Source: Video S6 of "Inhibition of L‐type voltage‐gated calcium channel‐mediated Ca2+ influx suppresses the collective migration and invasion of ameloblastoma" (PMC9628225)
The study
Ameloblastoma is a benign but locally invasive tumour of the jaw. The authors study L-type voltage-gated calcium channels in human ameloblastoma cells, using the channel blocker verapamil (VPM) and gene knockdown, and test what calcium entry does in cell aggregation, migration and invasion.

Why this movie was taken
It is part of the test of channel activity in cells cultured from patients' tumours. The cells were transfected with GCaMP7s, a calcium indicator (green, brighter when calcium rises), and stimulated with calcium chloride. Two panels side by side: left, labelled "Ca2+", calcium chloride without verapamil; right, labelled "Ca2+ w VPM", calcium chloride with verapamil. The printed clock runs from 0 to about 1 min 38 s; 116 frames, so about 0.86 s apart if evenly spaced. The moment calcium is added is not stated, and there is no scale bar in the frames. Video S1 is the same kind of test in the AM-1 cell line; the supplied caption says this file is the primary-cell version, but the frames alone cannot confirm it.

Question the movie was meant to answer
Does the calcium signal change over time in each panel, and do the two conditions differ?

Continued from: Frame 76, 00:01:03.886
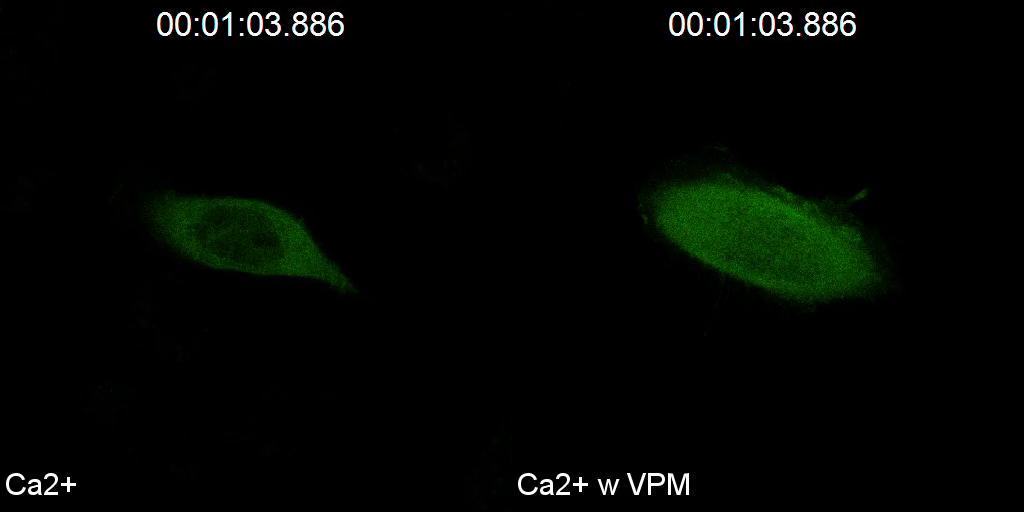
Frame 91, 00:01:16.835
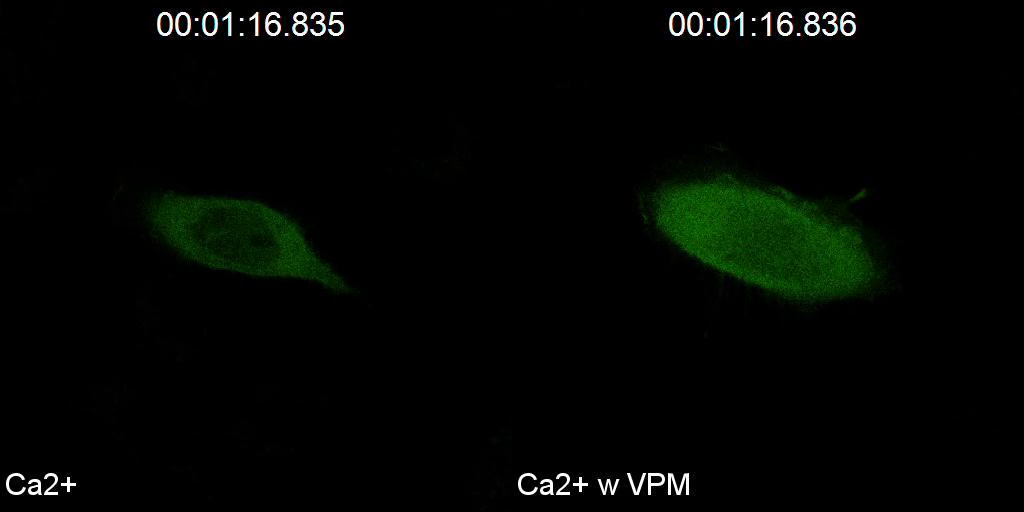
The verapamil-treated cell is clearing one calcium rise and making another, weaker one. The site that fired twice fades from 64 s and is almost back to its earlier level by 71 s, and the whole-cell rise loses about half its height, as expected when pumps and store uptake outpace a source that has stopped. From 71.7 s GCaMP7s then climbs gradually along the other long edge, where the very first patch appeared, gains about a fifth by 75.1 s and has largely fallen back by 76.8 s. The broad end of the cytoplasm brightens with it, by about a tenth, and stays so. A gradual, broad, reversible gain suits slow entry or scattered small releases better than one cluster firing; a small focus change is harder to exclude here than for the sudden patches.

The untreated cell starts no third rise, about 51 s after its second began, with no brightening at the process base. Its process tip recedes steadily and its nucleus follows in the same direction, while faint debris on the dish stays in place, so the cell is drawing in its process rather than drifting. Thinning of the process explains part of the dimming there. With the untreated cell quiet, this interval cannot show whether verapamil blocks entry.

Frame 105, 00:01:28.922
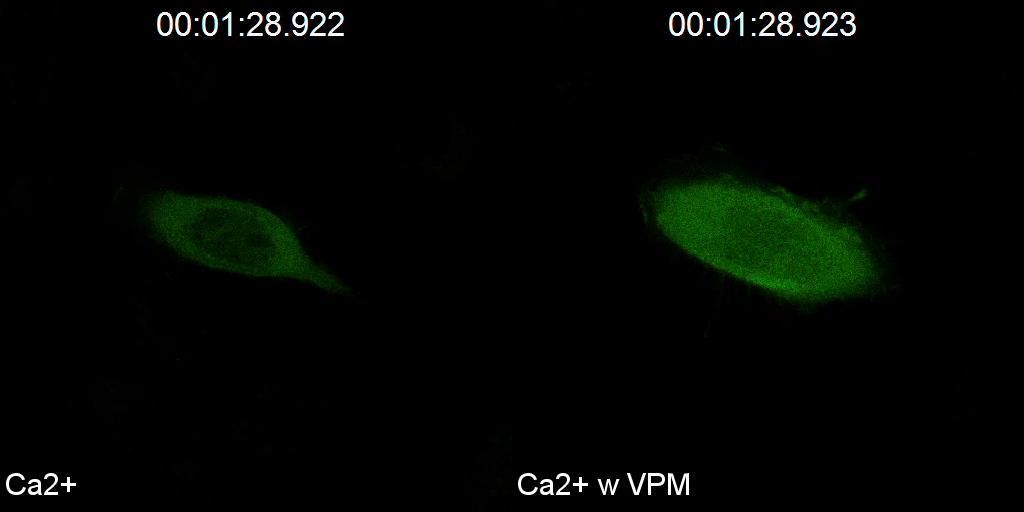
The verapamil-treated cell starts a new calcium rise at its long edge and lets it spread. GCaMP7s is flat there until 83.7 s, steps up at 84.6 s within one frame interval, just along the edge from the first patch, and keeps climbing to nearly half above its earlier level by 88.9 s. The cytoplasm next to it and the nuclear region have also brightened, by about 15%, while the broad end of the cell does not change. A sudden start followed by steady growth suits an opening of channels or stores that then persists, through routes other than L-type, incompletely blocked channels or repeated release. The first patch stayed local; this one is outgrowing local pumps and buffers. A focal tilt could brighten one side, but would not obviously begin at an edge in one step and then widen, and the fine projections stay equally sharp.

The untreated cell stays at rest, with no third rise about 63 s after its second began. Its process grows thinner and smoother as the tip recedes, without brightening, which fits slow withdrawal of the process. Any activity is now in the verapamil cell, so this interval does not show suppression by the drug.

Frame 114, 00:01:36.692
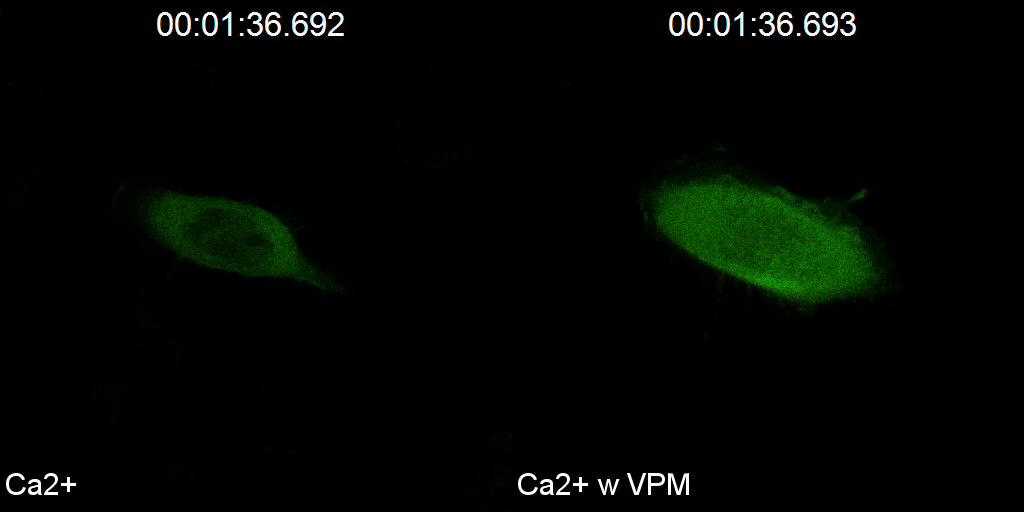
The verapamil-treated cell is still building its calcium rise. GCaMP7s along the long edge climbs almost without pause, reaching about 75% above its level before the rise by 96.7 s, and the signal now fills the nuclear region and the narrower end of the cell, while the broad end stays flat. The whole cell is nearly a quarter brighter than at 83.7 s. The first patch came and went within 7 s, so this rise needs continuing entry or repeated store release that exceeds local removal. The unchanged broad end acts as an internal control against a general change in illumination or focus, although a tilt cannot be ruled out completely.

The untreated cell remains at rest, with no third rise about 71 s after its second began. Its process thins further and its tip recedes faster, with no calcium signal before it in this interval. The early rises in the process came about a minute before, so a direct link is doubtful.

Over the movie so far, the untreated cell made two large, brief local rises, and the verapamil cell made several smaller ones followed by a slower, spreading rise. That fits reduced and delayed entry, but not its absence, and one cell per condition with an unknown addition time cannot establish an L-type effect.

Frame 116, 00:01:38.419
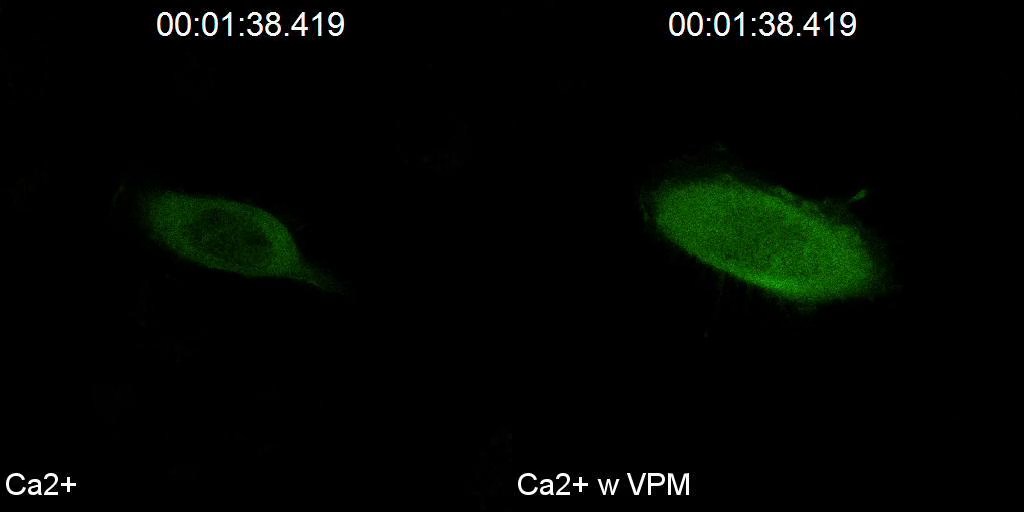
The verapamil-treated cell ends the movie with its late calcium rise at or near its highest level. GCaMP7s along the long edge is about 80% above its level at 83.7 s and the whole cell about a quarter brighter, with the signal still spread over the nuclear region and narrower end. The last frames may be levelling off, but they are too few to tell a plateau from a pause. Lasting about 14 s, this rise has outlived every earlier signal in either cell at its source, so entry or release must be continuing. No recovery was recorded, so its full size and duration are unknown.

The untreated cell remains at rest about 72 s after its second rise began. It has drawn in much of its process and moved its nucleus slightly away from it.

The untreated cell's signal therefore changed in two brief, large local rises and then went quiet, while the verapamil cell made smaller local signals and ended on a sustained, moderate rise. Testing whether L-type block explains the smaller size would need more cells, a known addition time, longer recording and each cell's response normalised to its own baseline.

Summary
Tumour cells keep cytosolic calcium low by balancing entry and leak against extrusion and store uptake. Voltage-gated channels or store release can briefly overwhelm that balance. Each panel follows one GCaMP7s-expressing cell.

The untreated cell showed no clear rise until 19.9 s, when calcium rose in its process and peaked at the base at about 21.6 s, at least 3.6 times the resting signal. A second rise began at 25.9 s, before the first had cleared, and peaked at the base at 27.6 to 28.5 s. Both spread to the cytoplasm beside the nucleus, and the nucleus itself rose slowly by 30 to 60%, but the far cytoplasm never responded. The excess halved every 3.5 to 5 s, the base was back to rest by about 51 s, and no third rise followed.

The verapamil cell was not silent. Its signal fell over the first 8 s, most at one edge. It then made a patch there (8.6 s, held to 12.1 s, gone by 15.5 s), two at the opposite edge (56.1 and 61.3 to 63.0 s), a weak gain at 72 to 76 s, and a rise from 84.6 s that spread over half the cell and was still high at the end.

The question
Partly. Calcium clearly changes over time in both panels. For the untreated cell compare 19.0 s with 21.6 s (first rise), 27.6 s (second rise) and 51.8 s (rest). For the verapamil cell compare 7.8 s with 8.6 to 12.1 s (local patch), 55.3 s with 57.0 s (second site), and 83.7 s with 98.4 s (late rise, about 80% at the edge and 25% over the cell). The conditions differ most at 20 to 35 s, in the direction expected if verapamil reduces L-type entry: the untreated signal is larger and the treated one smaller. After about 51 s the untreated cell is quiet and the verapamil cell is the active one, so the drug does not abolish calcium signals here and may only reduce or delay them.

The movie does not show that verapamil causes the difference: there is one cell per condition, they differ in shape and starting brightness, and the time of calcium addition is unknown. In the companion AM-1 movie an untreated cell also made a large rise, from 26.8 s, which did cross the cell, while the verapamil cell made nothing comparable. In other work on primary ameloblastoma cells, potassium depolarisation raised calcium and verapamil suppressed the response (PMC9440535), so L-type entry is plausible. GCaMP sensors can also disturb L-type channel gating (PMC5904127).

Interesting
1. The process fires twice (19.9 and 25.9 s) and the signal stops near the nucleus. Clustered entry channels or sensitive stores there could make it a local signalling site. The repeat is certain; the mechanism is not. Test by staining CaV1 channels and IP3 receptors, and imaging after thapsigargin, IP3 receptor block or calcium-free medium.

2. The verapamil cell signals repeatedly from fixed sites at its edges, and late on a rise escapes from one and spreads. Fixed sites suit tethered IP3 receptor clusters, as in HeLa cells (PMC8302619), but other channels or incomplete block could supply them. I am confident of the early patches as calcium, fairly confident of the late rise, and not of the source. Test with store depletion, a verapamil dose series, CaV1 knockdown and longer, membrane-proximal imaging.

3. The untreated cell draws in its process, and its nucleus moves away from it by about 7% of the cell's length, while debris on the dish stays put. The process could be a trailing tail whose calcium rises aid later retraction. The movement is well supported, although changes in focus may exaggerate it; the causal link is speculative, since most of the withdrawal comes long after the rises. Test with longer imaging, a calcium-insensitive reference fluorophore, and local calcium uncaging in the process.

